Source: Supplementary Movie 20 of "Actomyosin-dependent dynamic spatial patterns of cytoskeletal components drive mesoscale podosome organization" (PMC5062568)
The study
The authors film podosomes, small adhesive structures with a dense F-actin core, in human dendritic cells grown from blood monocytes. Podosomes sit in clusters on the underside of the cell. The authors map how podosome components move within a cluster using twSTICS, an image correlation method that gives local direction and speed.

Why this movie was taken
It compares an untreated cell (Control, two left panels) with another cell pretreated with 20 µM blebbistatin, a myosin IIA inhibitor (two right panels; pretreatment 30 min in the movie caption, 60 min in the figure legend). Both express LifeAct-RFP, which labels F-actin. In each pair, the right panel is the confocal movie in grey (10-frame moving average); the left is the vector map over the same series with static signal filtered out. Arrows show direction; arrow size and colour show speed, 0 (blue) to 0.50 µm/min (red). Some vectors may be noise. Cells on glass, 37 °C, 15 s per frame, clock 0 to 22 min. Scale bars 10 µm.

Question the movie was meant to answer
How does F-actin movement in podosome clusters compare between untreated and blebbistatin-treated cells?

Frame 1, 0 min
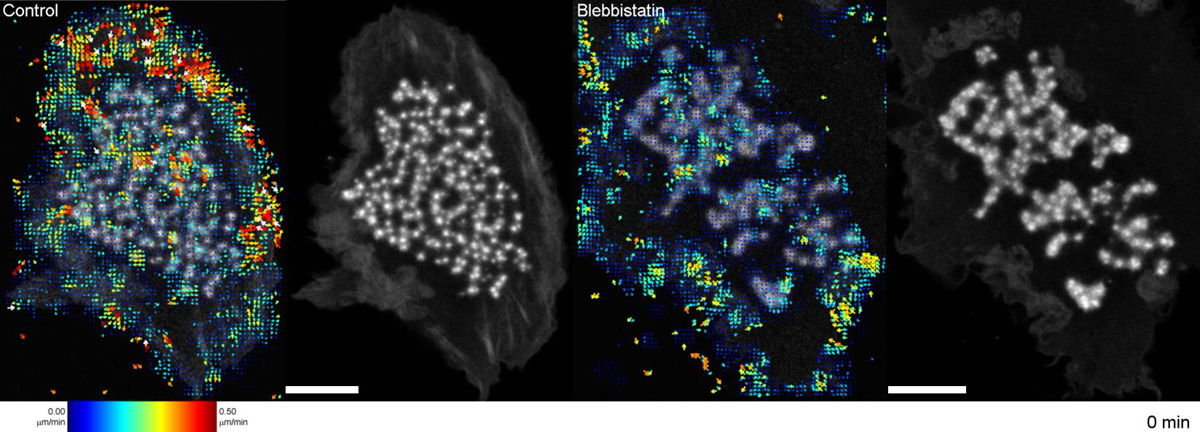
The dendritic cell grips the glass with a cluster of podosomes, each with an F-actin core that pushes on the membrane. From other work, the core's branched, Arp2/3-nucleated centre is encased by unbranched filaments; ventral filaments bound by vinculin run from the core to the membrane, and dorsal filaments crosslinked by myosin IIA link neighbouring podosomes (PMC6858452). Polymerisation in the core and contraction along these links are thought to balance, letting podosomes move together. Blebbistatin traps myosin II before its power stroke, weakly bound to actin (PMC6050972), so the comparison asks how much F-actin movement needs that pull.

The control cell has well over a hundred separate, fairly evenly spaced cores, as expected of a network under tension, and long actin bundles curve along its margin. Its F-actin moves fastest in that margin, at and probably beyond the 0.5 µm/min top of the scale, with patches of intermediate to fast flow among the cores.

The treated cell, already exposed to drug, keeps its cores, so they do not need full myosin activity to persist. They crowd into chains and clumps separated by bare gaps, and the margin is ruffled, without obvious bundles. Most cluster vectors are slow, with small faster patches; ruffles move more. Lost tension probably explains this, but these are different cells, and isolated vectors outside them are likely noise.

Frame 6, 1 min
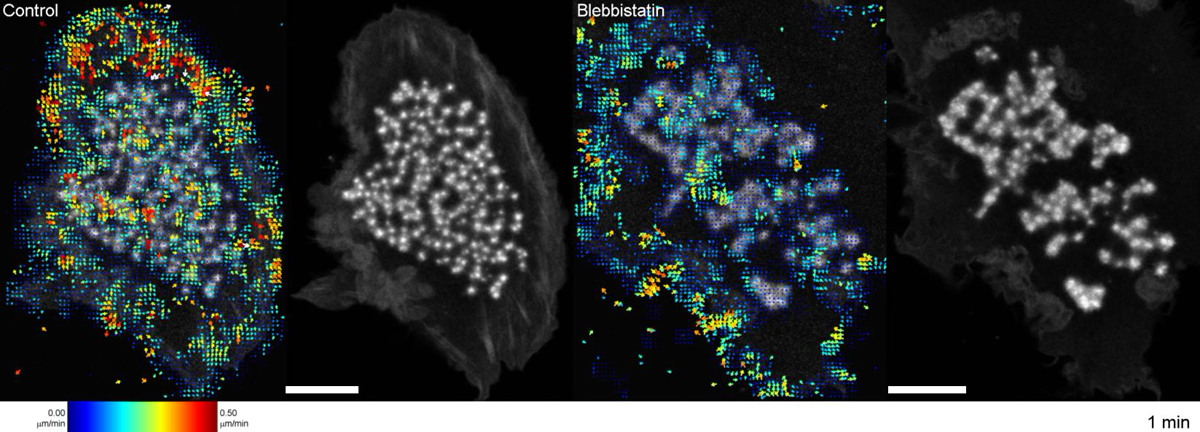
In the control cell, F-actin movement shifts from place to place while the podosomes hardly shift. The fast patch among the central cores weakens as others strengthen lower in the cluster and toward its tapered side. The upper margin keeps flowing near the top of the scale, while flow along the bundle-rich side slows. Since the cores stay separate and almost in place, the vectors probably report small displacements plus actin intensity fluctuating within and between them, as local pushing and pulling go in and out of balance.

In the treated cell, the large clumps keep their shape and most of their actin stays slow, with an intermediate patch strengthening beside the upper clump. A small outlying group of cores above that clump starts to fade, losing roughly a third of its F-actin as intermediate to fast vectors appear along its edge, so those vectors probably report actin being lost there. The clearest gain in speed is in the ruffled margin below the cluster, where flow rises gradually to roughly 0.3–0.4 µm/min while the opposite edge quiets. Ruffles are probably driven mainly by polymerisation, so actin can still move there with myosin II inhibited. Time averaging smooths faster changes in both cells.

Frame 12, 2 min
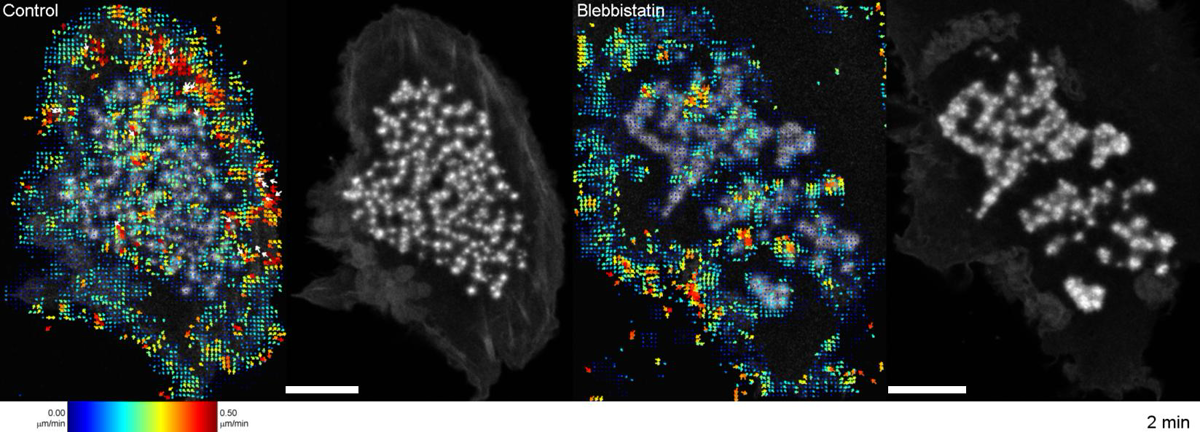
In the control cell, actin flow keeps relocating within a podosome network that stays put. A fast patch builds among the upper-central cores and then eases, while the patches in the lower cluster fade to mostly slow flow. The margin beside the long bundles speeds up again to near 0.5 µm/min, so its earlier slowing was transient. This fits local, short-lived imbalances between core polymerisation and actomyosin pull, although the vectors cannot separate the two.

The treated cell takes down podosomes at the edges of its cluster while myosin is inhibited. The outlying group above the upper clump shrinks to two cores, and a short, thick row of cores between the middle group and the lowest clump loses about a third of its F-actin from one end. Fast vectors flare at that fading end and beside the outlying group, so part of the movement here is probably disassembly. The intermediate patch beside the upper clump fades, while a small fast patch builds within that clump. The compact lowest clump stays slow, and the fastest ruffle activity shifts along the margin. So far, fast flow in the treated cluster stays confined to isolated spots.

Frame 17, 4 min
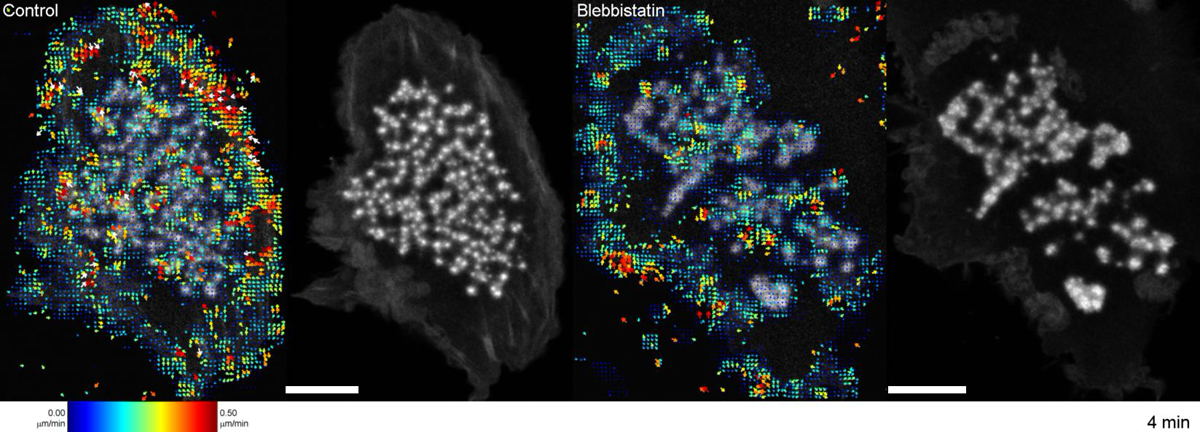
The control cell keeps redistributing actin movement within its podosome network, while the cores barely shift. The fast upper-central patch dies away, and new ones build at the tapered side and among the neighbouring cores, reaching the top of the scale in places. Along the bundle-rich margin, flow stays near 0.5 µm/min, and many of its fastest vectors now point inward, toward the cluster. That resembles the retrograde flow seen at other cell edges, where polymerisation and myosin pull both contribute; which dominates here is not shown.

The treated cell finishes dismantling the outlying group above its upper clump down to a single core, and the short row between the middle group and the lowest clump also shrinks to one isolated core. The fast vectors there fade as little is left to lose, which again ties them to disassembly. The middle group's sparse arm loses F-actin too. The large clumps otherwise keep their arrangement with mostly slow flow, and fast ruffle flow contracts to a stretch farther along the lower margin. Persistence alone cannot separate signal from noise, since successive maps probably share frames.

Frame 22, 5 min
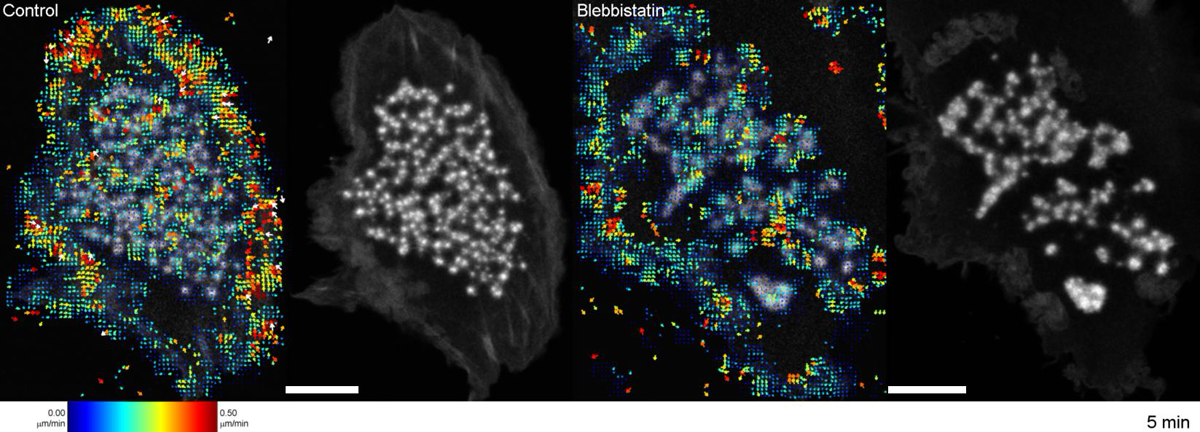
The control podosome network goes through a quieter spell while the cell's edge stays active. Fast actin movement at the tapered side and among the central cores first intensifies, then breaks up. A smaller patch builds among the upper cores and also eases, leaving mostly slow flow. The cores largely hold their spacing, so the network can stay intact while its movement rises and falls. In other work, podosome actin oscillates over several minutes through competing polymerisation and myosin contraction (PMC10202956), which could explain this episode. The margin keeps its own pattern: rapid inward flow along the upper bundles weakens, while flow stays fast farther down and rises at the opposite upper corner.

In the treated cell, the middle group goes on thinning. Its sparse arm has lost about 40% of its F-actin since the start, and a small core beside the isolated one below it fades out. Small fast patches return at the group's sparse edge, so they may again mark cores being lost, while the lowest clump keeps its compact form and slow flow. Ruffle flow along the lower margin weakens. With the control cluster so quiet, the two clusters now look more alike, so no single moment can settle the comparison.

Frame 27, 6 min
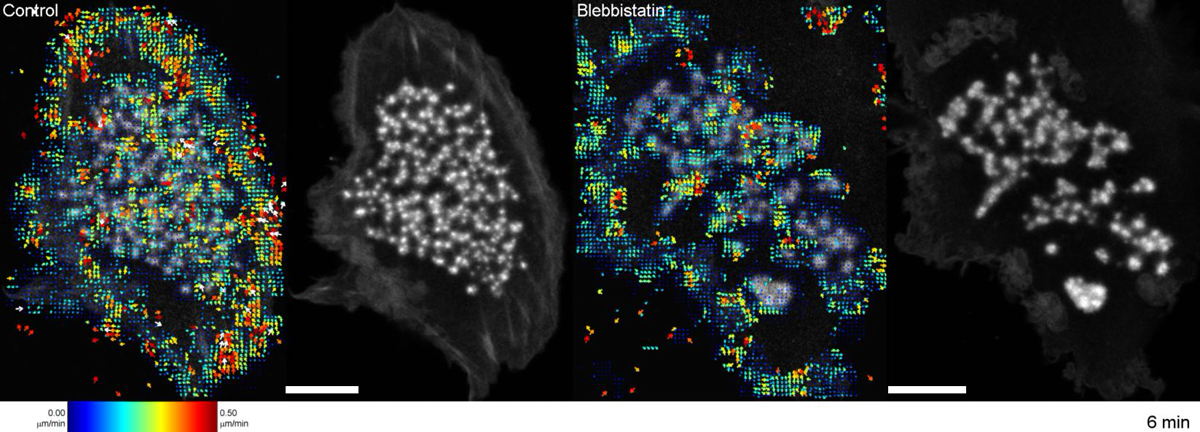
The control podosome network is coming out of its quiet spell. A fast patch flares among the cores at the cluster's upper outer side and subsides within about a minute, while intermediate-speed actin movement spreads through the middle of the cluster. Most cores keep their places, so the network has probably moved back toward imbalance between core growth and actomyosin pull with little remodelling. Fast flow on the bundle-rich side extends down toward the cell's lower end, where many vectors point back toward the cluster, again resembling retrograde flow. The tapered side and opposite upper corner slow down, so each stretch of the edge seems to vary on its own.

The treated cell keeps losing podosomes at its fringe. The last outlying core above the upper clump dims almost to background inside a small rim of fast vectors, as others did when they disassembled. The thin chain below that clump narrows as fast vectors appear at its base, and spots at the middle group's sparse edge fade. A few faster spots also rise in the upper clump; these could reflect actin turnover, residual myosin activity or noise. Fast movement therefore rises in both clusters, with the control still well ahead.

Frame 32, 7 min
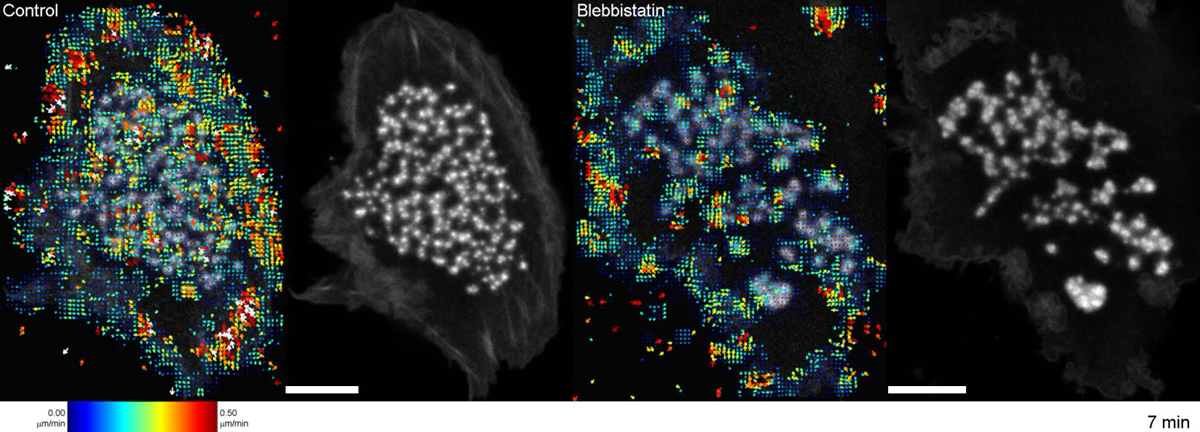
The control cell's podosome network resumes local actin movement with little change in layout. A fast patch builds over several frames among the upper-central cores and is still there at the end, while a patch among the lower cores strengthens briefly and then eases. Cores stay separate and almost in place, which again suggests short-range shifts and intensity changes as core growth and actomyosin pull fall out of step, rather than travel of the cluster. The edge that slowed earlier, on the upper side away from the long bundles and beside the cluster's taper, speeds back up to the top of the scale, so that slowing was temporary too. Fast flow persists at the cell's lower end.

The treated cell loses the last outlying core above its upper clump, and a core at the middle group's sparse tip dims strongly as fast vectors flare over it and partly subside. That arm is now down to about half its starting F-actin. At the other end of the group, the dense cores begin to brighten under mostly slow vectors, so actin is being lost at one end and added at the other. A fast stretch develops along the side margin beyond the upper clump, probably polymerisation-driven ruffling.

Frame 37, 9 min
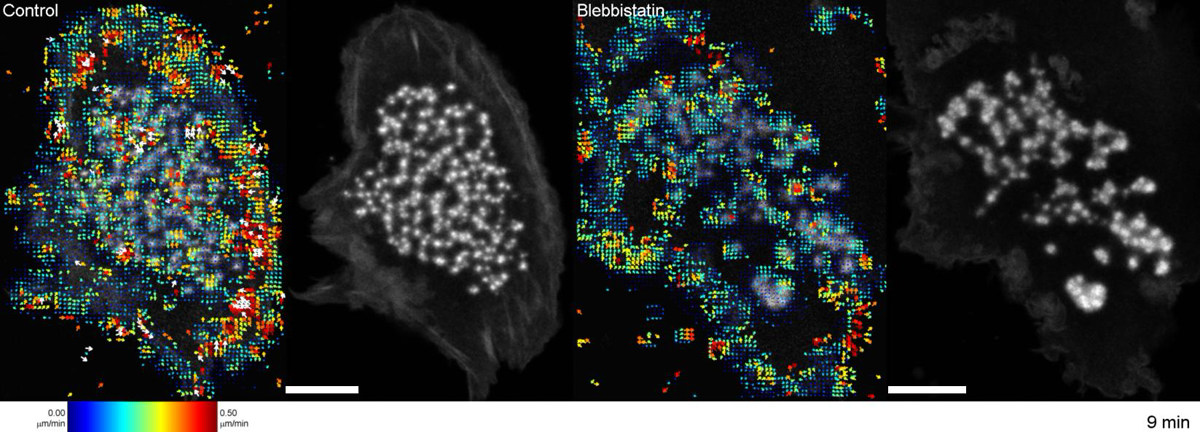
The control cell moves actin fastest along its bundle-rich side. Flow that had been concentrated at the lower end strengthens and extends up beside the lower podosomes, with many vectors at the top of the scale, while the opposite upper edge and the tip by the taper slow. Contracting bundles and edge polymerisation could both contribute. Among the cores, movement peaks near 8 min: the earlier upper-central patch breaks up and a compact fast one appears slightly deeper in the cluster. Most cores hold their places, but a gap starts to open in the upper cluster toward the bundle side, so the layout is not fixed.

In the treated cell, fast movement reaches its highest level so far, and much of it sits where podosomes are dimming: the outermost core of the thin chain, the middle group's sparse tip, where a core fades almost completely, and the top of the upper clump. This suggests that cores still turn over with myosin inhibited and that their loss supplies many of the fast vectors. The dense end keeps brightening under slower vectors. The fast stretch beside the upper clump weakens as a broader intermediate band builds along the adjoining lower margin, probably as ruffling shifts along the edge.

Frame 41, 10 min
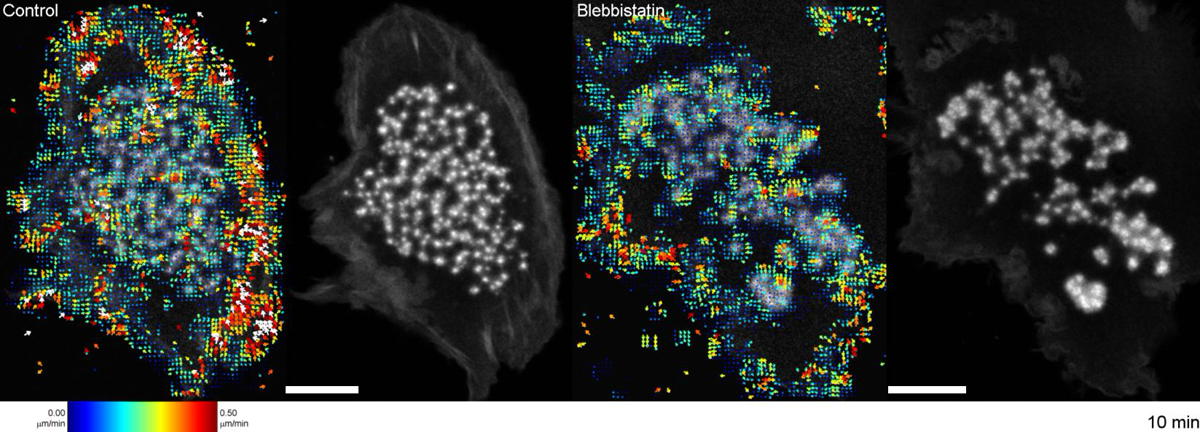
The treated cell loses a podosome while myosin is inhibited. The outermost core of the thin chain below the upper clump, already dim, fades from view. Fast vectors flare around it and then die away as it goes, so at least some fast spots in this cluster probably report a core disassembling rather than actin being carried somewhere. Construction goes on as well: the dense end of the middle group has gained roughly half again as much F-actin since 5 min, and a faint core reappears near the sparse tip that had emptied. The lowest clump gains intermediate movement along its upper rim and starts to enlarge. Ruffle flow in the nearby lower margin rises toward the top of the scale, as polymerisation-driven activity could.

In the control cell, the compact central patch breaks up, but fast spots elsewhere keep the network about as active as before. The gap in the upper cluster has widened to about 4 µm, showing that cores are lost here too. Meanwhile fast flow forms a nearly continuous band along the bundle-rich side, and the upper edge recovers. Margin and podosome network again vary separately, so strong edge flow does not necessarily drive movement among the cores.

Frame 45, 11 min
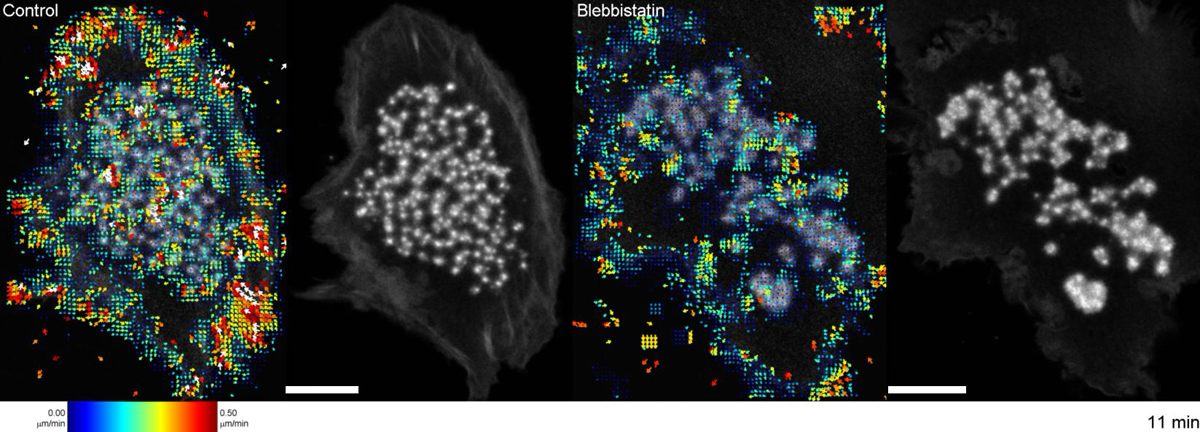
The control podosome network changes which sites are active without changing its overall level of movement. Short fast patches build over the last few frames in the middle of the cluster and near its top, some reaching the top of the scale, yet the cores there stay separate and almost in place. That again fits brief local imbalance between core growth and actomyosin pull. At the edge, the continuous band along the bundles breaks up, leaving fast flow mainly toward the lower end.

In the treated cell, the lowest clump grows, from about 15 to 18 µm² since 9 min, as fast spots appear inside it and then largely subside. Fast vectors can therefore accompany added actin as well as loss, though the clump could also be gathering cores. The dense end of the middle group reaches its brightest so far and its cores now merge into one mass. Ruffle flow along the lower margin stays fast for most of the minute and then drops sharply, so polymerisation-driven activity there seems to come in bursts. The outermost remaining core of the thin chain loses its intermediate vectors but remains visible, so such vectors do not by themselves signal disassembly. Most of the upper clump becomes slower still.

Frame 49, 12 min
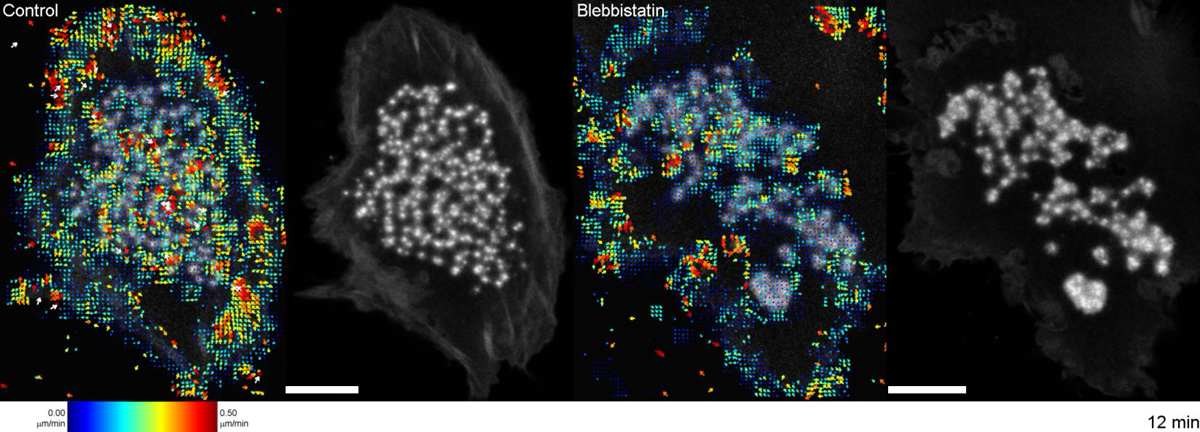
The control podosome network becomes more active while its edge calms. Fast movement among the cores rises by about half, to one of its highest levels, as the share of fast flow along the edge falls by about two fifths. A fast patch on the cluster's tapered side fades, but another in the centre persists and intensifies, and new ones build among the upper-central cores and toward the bundle-rich side. Most cores stay separate and nearly in place, so actin is probably shifting or fluctuating around many of them in turn; only the outermost core at the lower tip is clearly dimming. Flow along the lower bundles drops from the top of the scale to mostly intermediate but still points inward, so network activity does not need strong edge flow.

In the treated cell, fast spots strengthen under the upper clump and over the smaller isolated core near the lowest clump. That core is dimming but remains visible, so its actin is probably shrinking back. The adjacent lower margin speeds up again, supporting bursts of ruffling, while the lowest clump slows. A uniform fast block flares and vanishes outside this cell, warning that even coherent patches can be noise.

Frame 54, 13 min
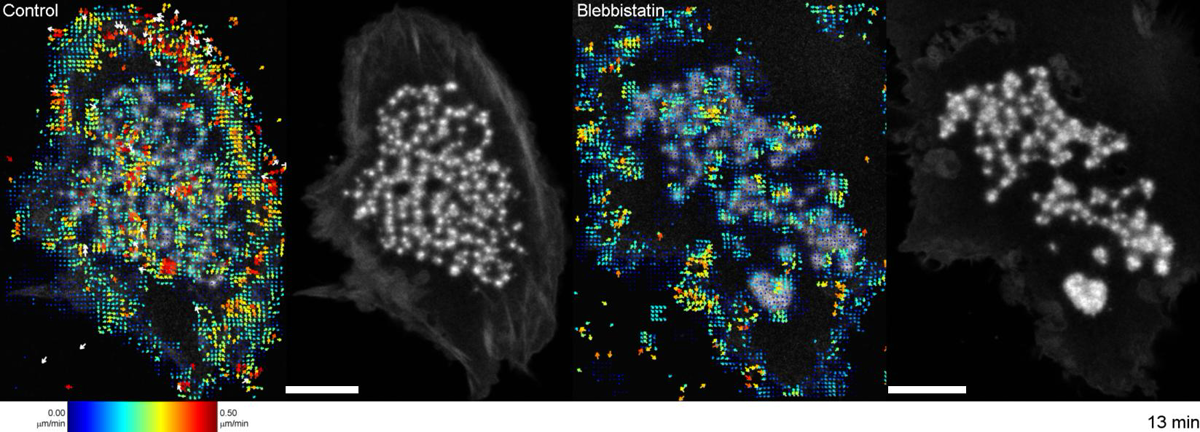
The treated cell shrinks a podosome without losing it. The small isolated core beside the lowest clump falls to well below two thirds of its brightness three minutes earlier, and the fast vectors that flared over it drop away as it reaches this low point. It remains visible as a faint dot, so the flare probably marked partial disassembly. Elsewhere the fast spot under the upper clump breaks up, the clusters stay mostly slow, and ruffle flow along the lower margin weakens to mixed intermediate speeds.

In the control cell, active sites change places while total movement in the network stays high. The central patch disperses within a few frames, whereas the upper-central one persists and spreads deeper, and another builds toward the bundle-rich side. A compact fast patch forms at the cluster's lower border over a core that brightens, so here the vectors probably accompany growth, while the next core outward fades almost completely. F-actin may be shifting from the outer core to the inner one, or the two may simply turn over side by side. Fast edge flow moves up to the upper bundle side as the lower bundles slow, but the edge as a whole is near its calmest, so a busy network does not need a busy edge.

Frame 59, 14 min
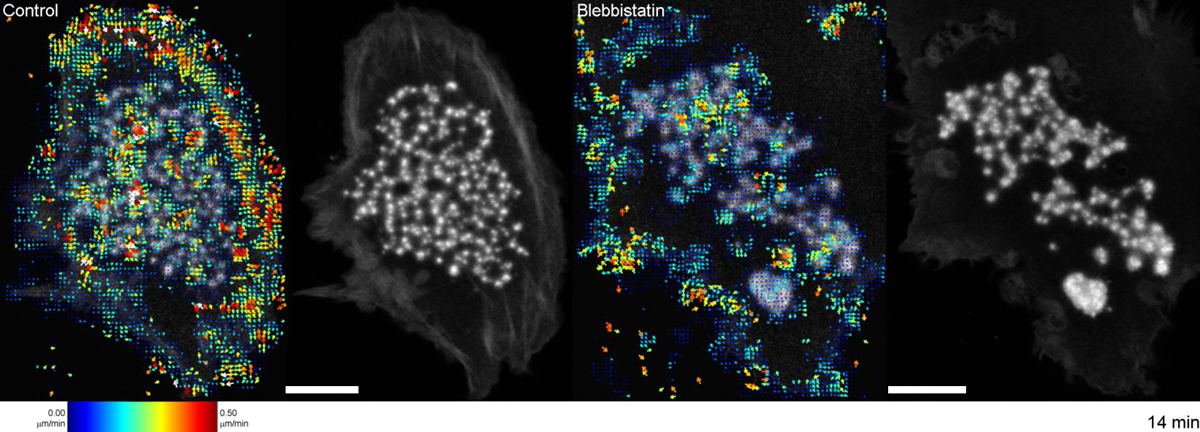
The control cell draws actin inward along a lengthening stretch of its bundle-rich side. Flow is near the top of the scale along the upper margin for most of the interval, then eases there as a continuous fast band extends down the bundles, so contraction or edge polymerisation has probably strengthened lower down. In the podosome network, the patches toward the bundle-rich side and at the lower border fade, while compact ones build near the top, in the centre and at the outer lower border. The border core under the earlier patch stays bright as its vectors slow, so its growth has probably levelled off, and the outlying core beyond it is now gone.

In the treated cell, a compact fast spot builds over the larger isolated core between the lowest clump and the middle group. That core stays visible but loses some of its F-actin, so it is probably shrinking in place. Its small neighbour, still present as a faint dot under slow vectors, begins to brighten again. The lowest clump, meanwhile, is large and smooth in outline, with slow vectors inside it. The upper clump gains scattered faster spots without changing shape, and ruffle activity moves to new stretches of the lower margin.

